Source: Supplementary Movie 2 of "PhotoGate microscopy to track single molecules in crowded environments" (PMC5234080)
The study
The authors develop a light microscopy method, PhotoGate, in which a focused laser (the gate beam) bleaches a region of interest and is then swept repeatedly around its boundary. They test it on fluorescent proteins in living mammalian cells.

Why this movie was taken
It is an annotated demonstration of the method on a live COS7 (monkey fibroblast) cell expressing the receptor EGFR fused to mNeonGreen. The single greyscale channel is mNeonGreen fluorescence under TIRF, which excites molecules near the coverslip. A 17 µm diameter area is bleached with 40 outward spirals of 200 ms each; the gate beam then sweeps its periphery every 2 s. An iris narrows the TIRF beam (10 W/cm²) to the region, so the rest of the cell is not excited during this imaging. Frames with the gate beam on were removed. Whether EGF was added is not stated. Acquisition 10 frames per second; the file contains many repeated frames, so follow the printed clock where present. Window 54 x 54 µm; scale bar 10 µm.

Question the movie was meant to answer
What fluorescent signal is present inside the region while its boundary is being gated, and how does it behave over time?

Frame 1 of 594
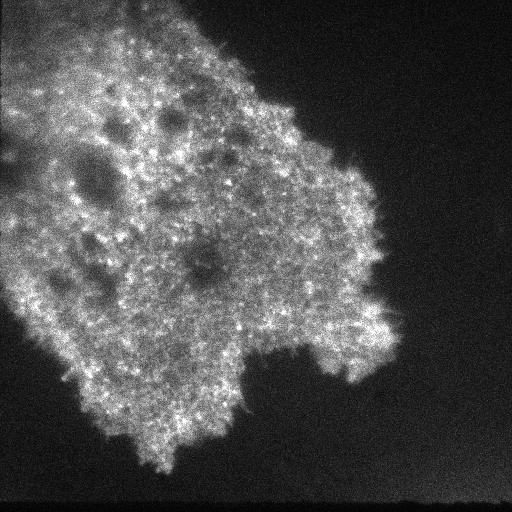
This COS7 fibroblast carries EGFR-mNeonGreen, a single-pass receptor tyrosine kinase, across the membrane pressed against the glass. In other work, EGFR diffuses laterally in the membrane, EGF binding promotes its dimerization and kinase activation, and receptors are internalized through clathrin-coated pits and either recycled or degraded. Newly made and recycled receptors also return by exocytosis, so a patch of membrane can gain receptors from its sides or from the cytoplasm.

The experiment will separate these routes: bleaching empties a 17 µm patch of fluorescent receptor, and the gate then bleaches receptors as they diffuse across its boundary, leaving those that slip through, or arrive on vesicles, visible at low density.

For now the cell appears unbleached. Receptor covers the whole basal membrane, out to a ragged margin with short spikes, probably filopodia or retraction fibres, and is too crowded to resolve single molecules. Brighter puncta within this carpet could be receptor clusters, coated pits or endosomes lying close to the membrane; one frame cannot tell which. The rounded dim patches are probably places where the membrane arches away from the glass, beyond the evanescent field, rather than receptor-free membrane. Whether the receptors are ligand-bound is unknown.

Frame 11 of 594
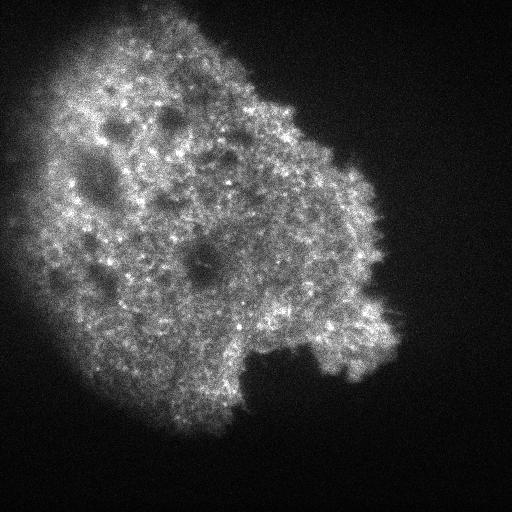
The cell has not retracted: its far flank and pointed lower lobe vanish abruptly behind a smooth, soft arc because the iris is narrowing the TIRF beam, so receptors there are probably still present but no longer excited. The opposite margin, still illuminated, keeps its shape and its spikes, as expected if the cell remains attached and spread.

Within the lit membrane, EGFR-mNeonGreen stays dense, with no emptied patch yet, so bleaching of the region has not visibly begun. Some puncta hold their positions while the finer grain around them rearranges. Long-lived puncta would fit coated pits, clusters or tethered endosomes; the shifting grain probably combines mobile receptors with camera noise, and the crowding prevents following individual molecules.

The rounded dim patches also stay put, which suits stable membrane topography, though it does not prove it. A short thin streak persists inside the central one, perhaps a membrane fold or a tubule reaching the evanescent field.

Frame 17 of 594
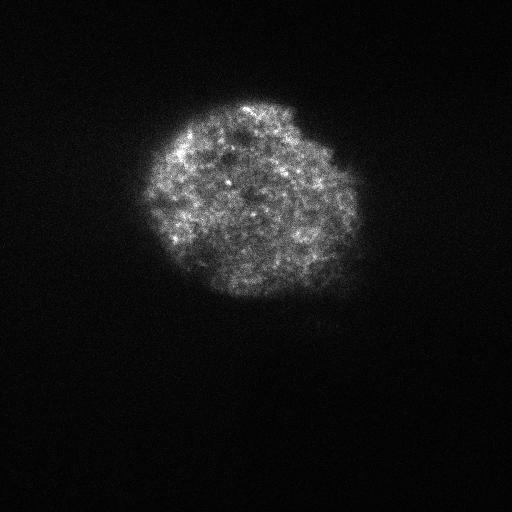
The cell itself has hardly changed. The lit membrane is now a disc roughly 20 µm across because the iris has kept closing, while the stretch of true cell margin still illuminated keeps its stepped outline, so the cell has neither retracted nor rounded up.

Inside the disc EGFR-mNeonGreen remains a dense carpet, so the patch has not yet been emptied. The receptors beyond it are probably still fluorescent and simply unexcited. They form a reserve that would refill a bleached patch by lateral diffusion: at the rates reported for EGFR in other cells (a few tenths of a µm²/s or less), that would take on the order of minutes, which is why the boundary must be gated.

A bright punctum near the middle holds its place throughout, as do the neighbouring dim patches. That strengthens the case for tethered structures, such as coated pits, clusters or docked endosomes, and for stable membrane topography, without telling these apart.

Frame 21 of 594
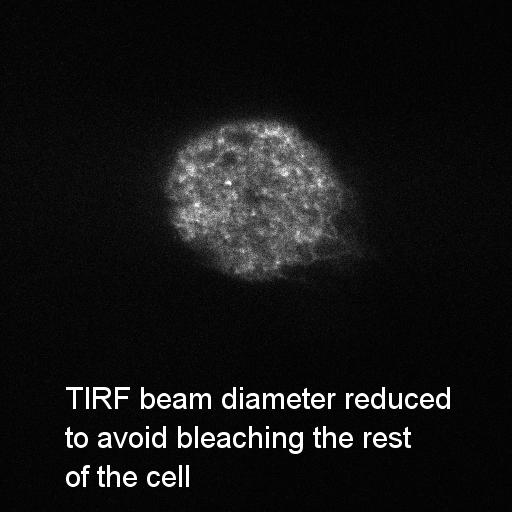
The receptor population itself is essentially unchanged: EGFR-mNeonGreen still forms a dense carpet, and no emptied patch has opened. The illuminated membrane has shrunk to about 18 µm across, close to the planned bleached area, and the caption confirms the iris as the cause. On the side nearest the free cell margin, the stepped outline has given way to a smooth arc, so the lit patch now probably lies inside the cell, with only a narrow strip of membrane on that side. Most receptors able to diffuse in would therefore come from the broader cell body.

Faint, thin strands extend past the lit patch on one flank. They are probably membrane folds or fibres excited by stray light, which would support the earlier inference that unlit receptors remain fluorescent.

The central punctum and dim patches again keep their places, consistent with tethered structures and stable membrane topography. The last two frames look identical, so their matching grain says nothing about receptor mobility.

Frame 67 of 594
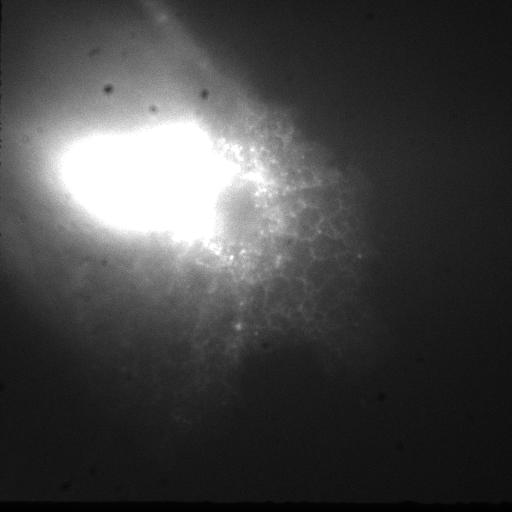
The bleaching laser is probably now on. A focused beam reaches deeper than TIRF, so it would excite EGFR-mNeonGreen throughout the cell's thickness, and this glare measures illumination rather than a surge of receptor. The saturated area extends well beyond the intended patch, perhaps because thick perinuclear cytoplasm there scatters light or holds much receptor, but overexposure hides the structure.

Receptor is still fluorescent outside the previously lit disc, supporting the inference that the iris left a reserve around it. Polygonal meshes with thin strands spread toward the cell margin, a pattern typical of peripheral endoplasmic reticulum, so part of the signal may be newly made receptor in the secretory pathway. The strands I earlier called membrane folds or fibres may likewise be ER tubules.

A smooth, dimmer oval about 5 µm across has appeared beside the glare, near the patch centre. One frame earlier, at the start of the glare, the same place was saturated, and under TIRF it carried a dense carpet of puncta. That makes bleaching by the outward spiral the likeliest cause, although a shift of the beam could also dim it, so whether the oval keeps growing is what would settle it.

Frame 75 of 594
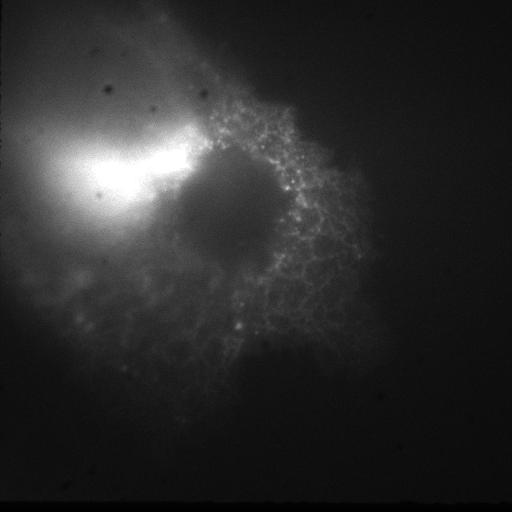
The gate beam is destroying mNeonGreen faster than neighbouring receptors can replace it. The smooth oval has grown steadily from about 5 to 12 µm across, erasing puncta and mesh as its edge advances outward. This settles the earlier question: the oval is bleached cell rather than an organelle-excluded region. The EGFR there is probably still present but dark. Loss of the mesh as well suggests that intracellular receptor above the membrane is also bleached. The faint haze left inside may be scattered or out-of-focus light.

Outside the advancing edge, the puncta and polygonal mesh persist, so a fluorescent reserve remains, some of it probably in ER and vesicles. Different parts of the rim brighten in turn as the beam circles, so this is not receptor gathering there.

The glare keeps to one side of the patch despite the moving beam, so it probably reflects thick, receptor-rich perinuclear cytoplasm more than my earlier note allowed. Its overall decline could combine bleaching with changing beam position.

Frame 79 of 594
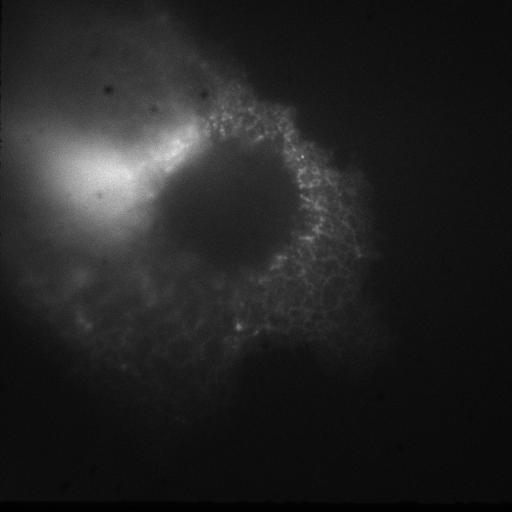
Bleaching continues to outrun any supply of fresh receptor. The cell's dark area has widened from about 12 to nearly 15 µm, approaching the planned 17 µm, and puncta that bordered it are gone. EGFR is probably still there, carrying bleached mNeonGreen. No puncta have reappeared inside, as expected if diffusion and vesicle delivery are slow compared with repeated beam passes, though single molecules would be invisible under this illumination.

The faint interior haze dims together with the perinuclear glare, so it is probably mostly scattered or out-of-focus light rather than receptor left in the membrane. That glare rose again before falling, so its brightness chiefly follows beam position; my earlier "overall decline" was not a steady loss of receptor.

Between the patch and the free margin, the cell keeps a narrow band of fluorescent mesh and puncta, and its stepped edge has not retracted. The cell shows no obvious acute damage, and a reserve of fluorescent receptor still surrounds the patch.

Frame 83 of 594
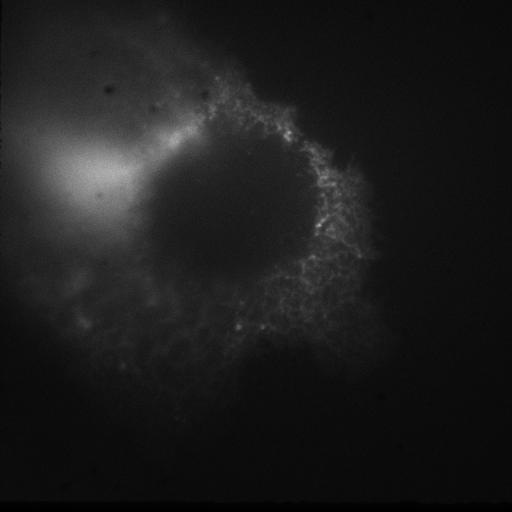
The bleached patch has now reached about 17 µm, the planned size, because mNeonGreen at its rim is still being destroyed faster than fresh receptor can enter. The receptor-bearing mesh and puncta toward the free margin have been eroded to a thin strip, just a few micrometres wide at its narrowest. Few fluorescent receptors are therefore left to diffuse in from that side, while the cell body still holds a large reserve.

Isolated faint spots are visible inside the emptied area, one of them only briefly, which qualifies my earlier statement that nothing had reappeared. They could be vesicles carrying unbleached EGFR inward, or clusters that escaped complete bleaching; they are too sparse and short-lived here to tell.

The perinuclear signal surged and then fell as the beam passed, revealing granules along the patch edge. These are probably endosomes or other receptor-rich compartments, consistent with a thick intracellular pool there. The free margin keeps its outline and spikes, so the cell still shows no obvious acute retraction.

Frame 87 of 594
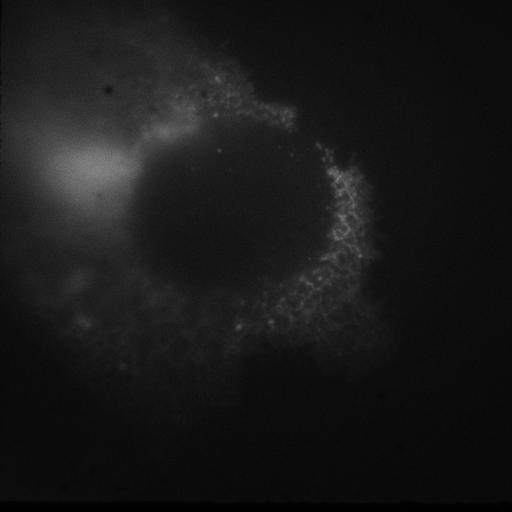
Bleaching has now used up the cell's supply of fluorescent EGFR along part of the free margin. The dark patch has widened to about 20 µm along its longest axis and broken through the thin strip I described, so little visible receptor is left there to diffuse back in. Its visible extent overshoots 17 µm, probably because the beam bleaches beyond its nominal path, so my "planned size" was not its limit. On either side of the breach the cell retains mesh and puncta, and the spikes nearby show no obvious retraction.

A few discrete spots now stand out inside the emptied area. One, roughly 3 µm from the rim, appears at nearly the same place at two separate moments, which favours a real, slow-moving structure over noise. It could be a vesicle delivered from the cytoplasm or a cluster that escaped bleaching; changing illumination prevents dating its arrival.

The perinuclear signal again saturates and fades as the beam passes, so the thick intracellular pool there remains fluorescent.

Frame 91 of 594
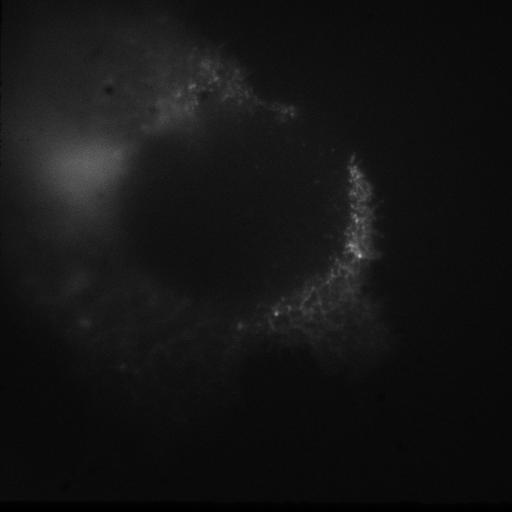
The cell has lost fluorescent EGFR over a still wider area. Bleaching is clearing its peripheral receptor faster than its thick perinuclear pool: the dark patch now spans about 23 µm, and the breach at the free margin has opened from roughly 3 to 7 µm. The cell keeps only a ribbon of mesh and puncta about 3 µm wide on that flank, so few visible receptors could re-enter from there. That flank goes dark and returns as the beam circles, so only what stays missing afterwards counts as bleached.

Fine spikes still project from the surviving ribbon, so the cell has bleached rather than retracted there.

The perinuclear pool saturates again before fading, and its edge has receded only about 1 µm. Deeper receptor, and so more mNeonGreen to destroy, probably slows bleaching there.

The persistent spot inside the patch has vanished under similar illumination. It probably bleached, though a vesicle leaving the focal plane would look the same. No receptor refilling is evident.

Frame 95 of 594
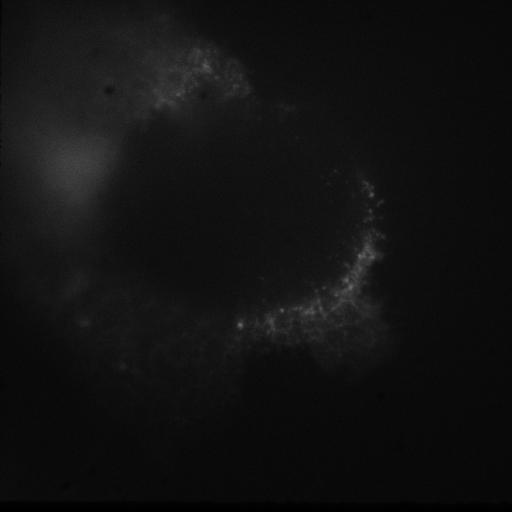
The bleaching front is consuming fluorescent EGFR at the cell's edge far faster than the surrounding receptor can replace it. The patch now spans about 27 µm, and the breach at the free margin has opened from roughly 7 to at least 10 µm. Beyond its far end, the continuous ribbon of mesh has broken into isolated puncta. Those puncta may outlast the mesh because clusters or vesicles hold more mNeonGreen, so some remains after the same exposure. Outlying spots still mark the earlier reach of the spikes, evidence again that the cell is bleaching rather than retracting.

A few faint spots lie just inside the breach. They are probably remnants of the bleached ribbon rather than vesicles delivering new receptor, though their arrival was not seen.

The perinuclear pool again saturates as the beam passes and its edge recedes only about 1–1.5 µm, supporting a deep store. A bright knob at that edge holds its place across the pass, so it is probably a discrete receptor-rich compartment. Fluorescent receptor has not visibly refilled the patch.

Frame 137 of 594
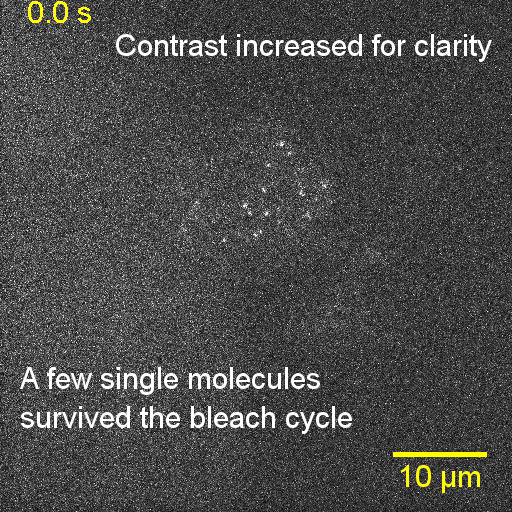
Bleaching has thinned the visible EGFR-mNeonGreen from a dense carpet to about 15 separate spots within roughly 12 µm of membrane, sparse enough to tell apart. Most receptors there are probably still present but dark, so the visible ones act as tracers in membrane that is still crowded with EGFR. This corrects my "emptied patch": receptors this faint would have been lost in the earlier glare, and only TIRF with raised contrast reveals them.

The caption calls the spots single molecules that survived bleaching. Their small, point-like appearance fits, but some are brighter or closely paired, so dimers or small clusters remain possible. Stepwise bleaching would help distinguish them. Because the clock starts here, at 0.0 s, a few could also have arrived by diffusion or exocytosis after bleaching.

The perinuclear pool and marginal ribbon are now barely visible because the narrowed TIRF beam scarcely excites them, so they probably remain a fluorescent reserve. Whether the spots are mobile cannot yet be judged.

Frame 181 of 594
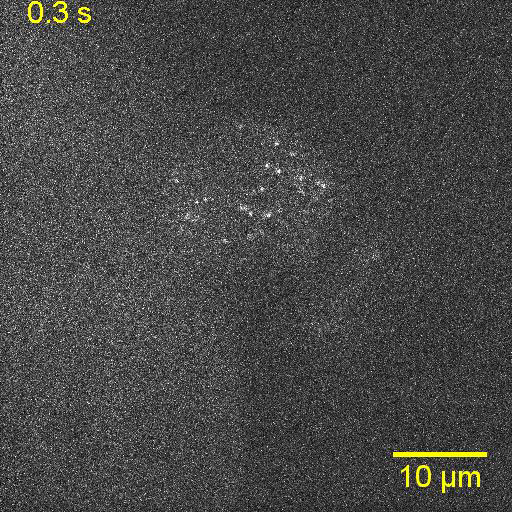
The surviving EGFR-mNeonGreen receptors are probably diffusing slowly in the plasma membrane. Over 0.3 s, most spots in the group can be matched to one within about half a micrometre of its earlier place. Several are offset by roughly 0.1–0.4 µm, in differing directions, so whole-cell drift is an unlikely cause. Shifts of that size suit diffusion coefficients up to about 0.1 µm²/s, within the range reported for EGFR elsewhere, although localization noise explains the smallest ones. Receptors that barely move could be confined or clustered, in coated pits for example.

One spot has faded, as bleaching or blinking of a single mNeonGreen would cause, and a close pair has blurred. A few others have become visible, some well inside the group. Diffusion from the boundary could not carry a receptor that far in 0.3 s, so recovery from a dark state, a change in signal above noise, or vesicle delivery is likelier. There is no broad refilling yet.

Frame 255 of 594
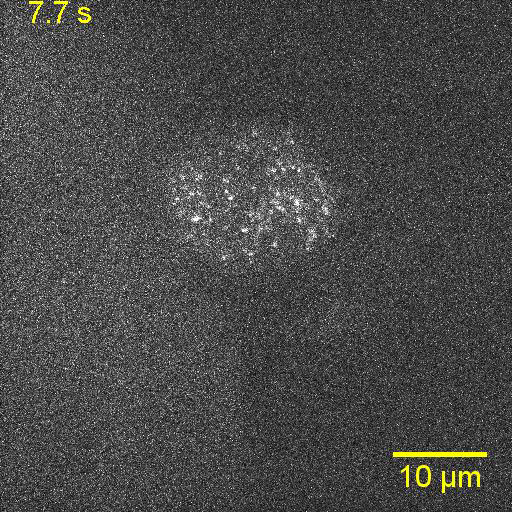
The patch is regaining visible EGFR-mNeonGreen: the population has roughly tripled, from about 20 spots to about 60, filling a disc about 17 µm wide, and its total fluorescence has risen as much. Nearly all the gain comes in the first 3.5 s. The broad refilling I had found absent has therefore occurred, and most spots present now were not visible survivors at the start.

The interior brightens together with the rim, with no front moving inward. At the slow diffusion I estimated, a receptor would travel only about 2 µm in 7 s, so lateral entry alone cannot explain this. Recovery of mNeonGreen from dark states is a strong candidate, because it would act everywhere at once; GFP does this within seconds of strong bleaching [PMC4169462]. Vesicles or ER carrying receptor could also contribute, but no spot is seen to arrive and spread.

The gate's work also shows. About every 1.9 s on the clock, rim fluorescence drops abruptly, by roughly a tenth to a quarter, and then climbs back, while the interior loses little. That fits a sweep bleaching receptors near the boundary.

Two interior spots about 2 µm apart stay within about 0.3 µm of their places from the start, and a bright cluster toward the side away from the free margin does so from about 4 s, suggesting confined or clustered receptors.

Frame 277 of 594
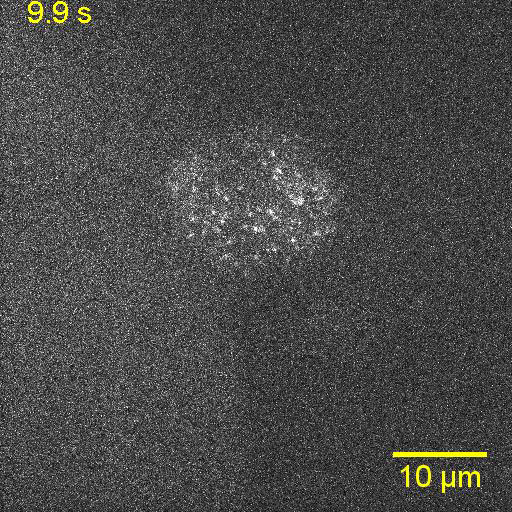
The visible EGFR-mNeonGreen population has stopped growing: over 2.2 s the same roughly 17 µm disc holds about 60 spots. The one clear change is a sudden loss at about 9.5 s, when the next gate sweep removes around a seventh of the patch's fluorescence, proportionally more at the rim than in the interior. A plateau therefore implies that appearance, by dark-state recovery, vesicle delivery or slow entry past the gate, is roughly balanced by these periodic losses and by bleaching. It does not tell the sources apart.

Beneath that steady total, individual receptors keep changing. Most spots shift, fade or appear, and they are now too crowded to follow reliably. The bright cluster toward the side away from the free margin is an exception, staying within about 0.5 µm, as are the two interior spots held since the start. At 0.1 µm²/s a free receptor would typically wander about 1 µm, so these are probably confined: receptor clusters, coated pits or docked endosomes.

The soft haze between spots could be faster or out-of-focus receptor. No spot is seen to burst and spread, so fusion remains unsupported.

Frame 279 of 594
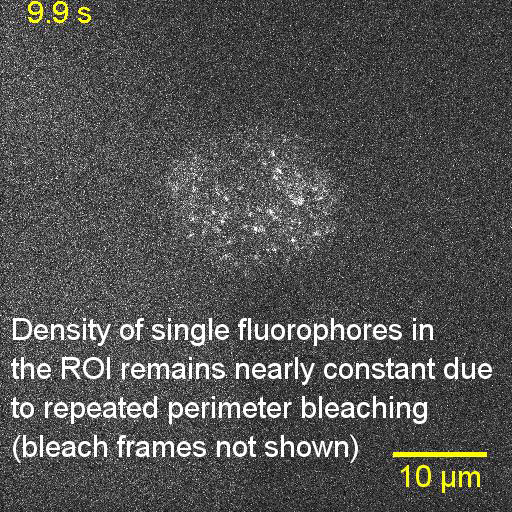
No biological time passes here: the clock stays at 9.9 s and every EGFR-mNeonGreen spot keeps its exact place and brightness, so this is one held image, and its stillness says nothing about receptor mobility.

The new caption attributes a nearly constant density of single fluorophores to repeated bleaching at the patch boundary. That agrees with the recent plateau, but not with the earlier rise from about 20 spots to about 60. The sudden losses seen about every 1.9 s show that the gate does darken receptors, chiefly near the boundary, and so helps hold the density down. It cannot itself add visible receptors in the patch interior. Those need another source, probably mNeonGreen recovering from dark states, perhaps with some vesicle delivery. A steady density would then mean that these gains, and any leakage past the gate, roughly match the sweeps' losses and bleaching by the imaging light. Without an ungated period in this cell, how far the patch would otherwise fill cannot be judged.

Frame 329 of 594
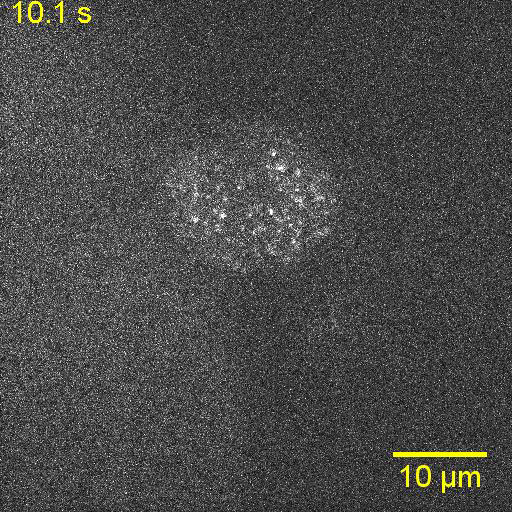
The gated patch holds its steady population of visible EGFR-mNeonGreen: over 0.2 s receptors still fill the same roughly 17 µm disc, with no clear change in density and no emptied rim.

At this short spacing individual receptors can again be matched. At least five bright spots, scattered across the patch, reappear within about 0.4 µm of their earlier places. A receptor diffusing at 0.1 µm²/s would typically move about 0.3 µm in that time, so these small shifts suit slow diffusion but cannot separate it from confinement.

Brightness changes more than position does. Two of the brightest spots have faded markedly, while several others have brightened or appeared, some well inside the patch. Such abrupt changes suggest a few mNeonGreen molecules blinking or bleaching, or receptors that briefly overlapped. Bright spots therefore need not be stable clusters or coated pits. Interior appearances again favour recovery from dark states over diffusion past the gate, without excluding vesicle delivery.

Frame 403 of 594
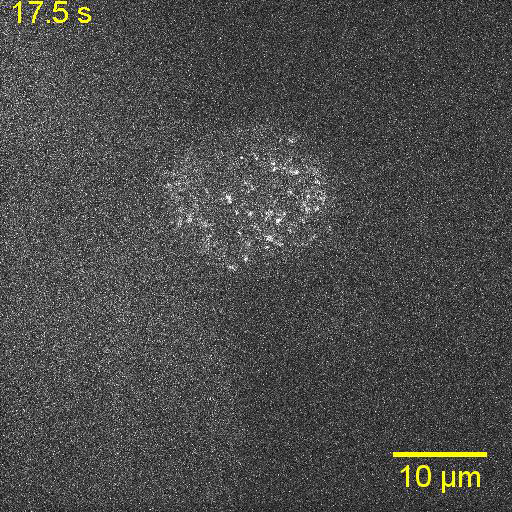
The patch keeps exchanging its visible receptors, and their number begins to slip: about 60 EGFR-mNeonGreen spots until roughly 13 s, nearer 50 by 17.5 s. Four gate sweeps fall in these 7.4 s, each taking around a tenth of the patch's fluorescence, most strongly at the rim, before it partly returns within 1–2 s. The slow decline suggests that recovery and delivery no longer quite replace what sweeps and imaging light bleach. No dense front advances from the rim, as expected if the gate bleaches receptors entering from the surrounding reserve, although the iris also helps define that edge.

Most spots cannot be traced through this interval. A receptor diffusing at 0.1 µm²/s would move about 0.7 µm between the moments compared here, close to its distance from a neighbour, so movement, blinking and replacement look alike. The earlier bright cluster has faded since about 11 s. The two interior spots about 2 µm apart, however, are still in place to within about 0.3 µm, as they have been from the start. Free receptors would have wandered about 2.6 µm in 17 s, so these are probably confined, perhaps in clusters or coated pits. Another spot, a few micrometres from them, becomes prominent near the end.

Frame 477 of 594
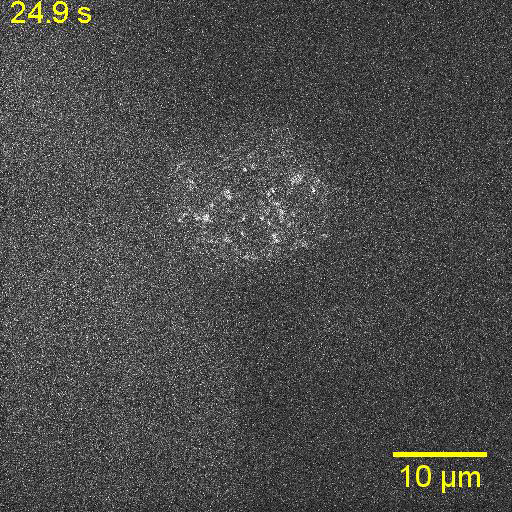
The patch is slowly losing visible receptors: EGFR-mNeonGreen spots fall by about a fifth over 7.4 s, from a little over 50 to about 40. Gate sweeps still take around a tenth of the fluorescence each time, and what returns between them no longer restores the earlier level. No inward front of receptors appears.

A few receptors are genuinely held in place. The spot that became prominent near the centre stays within about 0.2 µm throughout, where a freely diffusing receptor at 0.1 µm²/s would typically move about 1.7 µm. Confinement is therefore likelier than successive passing receptors: probably a small cluster, coated pit or docked vesicle. In other cells EGFR enters immobile states in coated pits even without ligand [PMC4648588]. A second spot, across the patch, holds its place from about 21 s. One of the two interior spots held since the start disappears at about 23 s, while its neighbour remains.

Toward the free margin, receptors form a bright site from about 20 s. Its core, within about half a micrometre, brightens and dims repeatedly but does not widen, and the membrane 1.5 µm and more away never brightens with it. That fits a held cluster or docked endosome gaining and losing visible receptors better than a fusion event, which should spread.

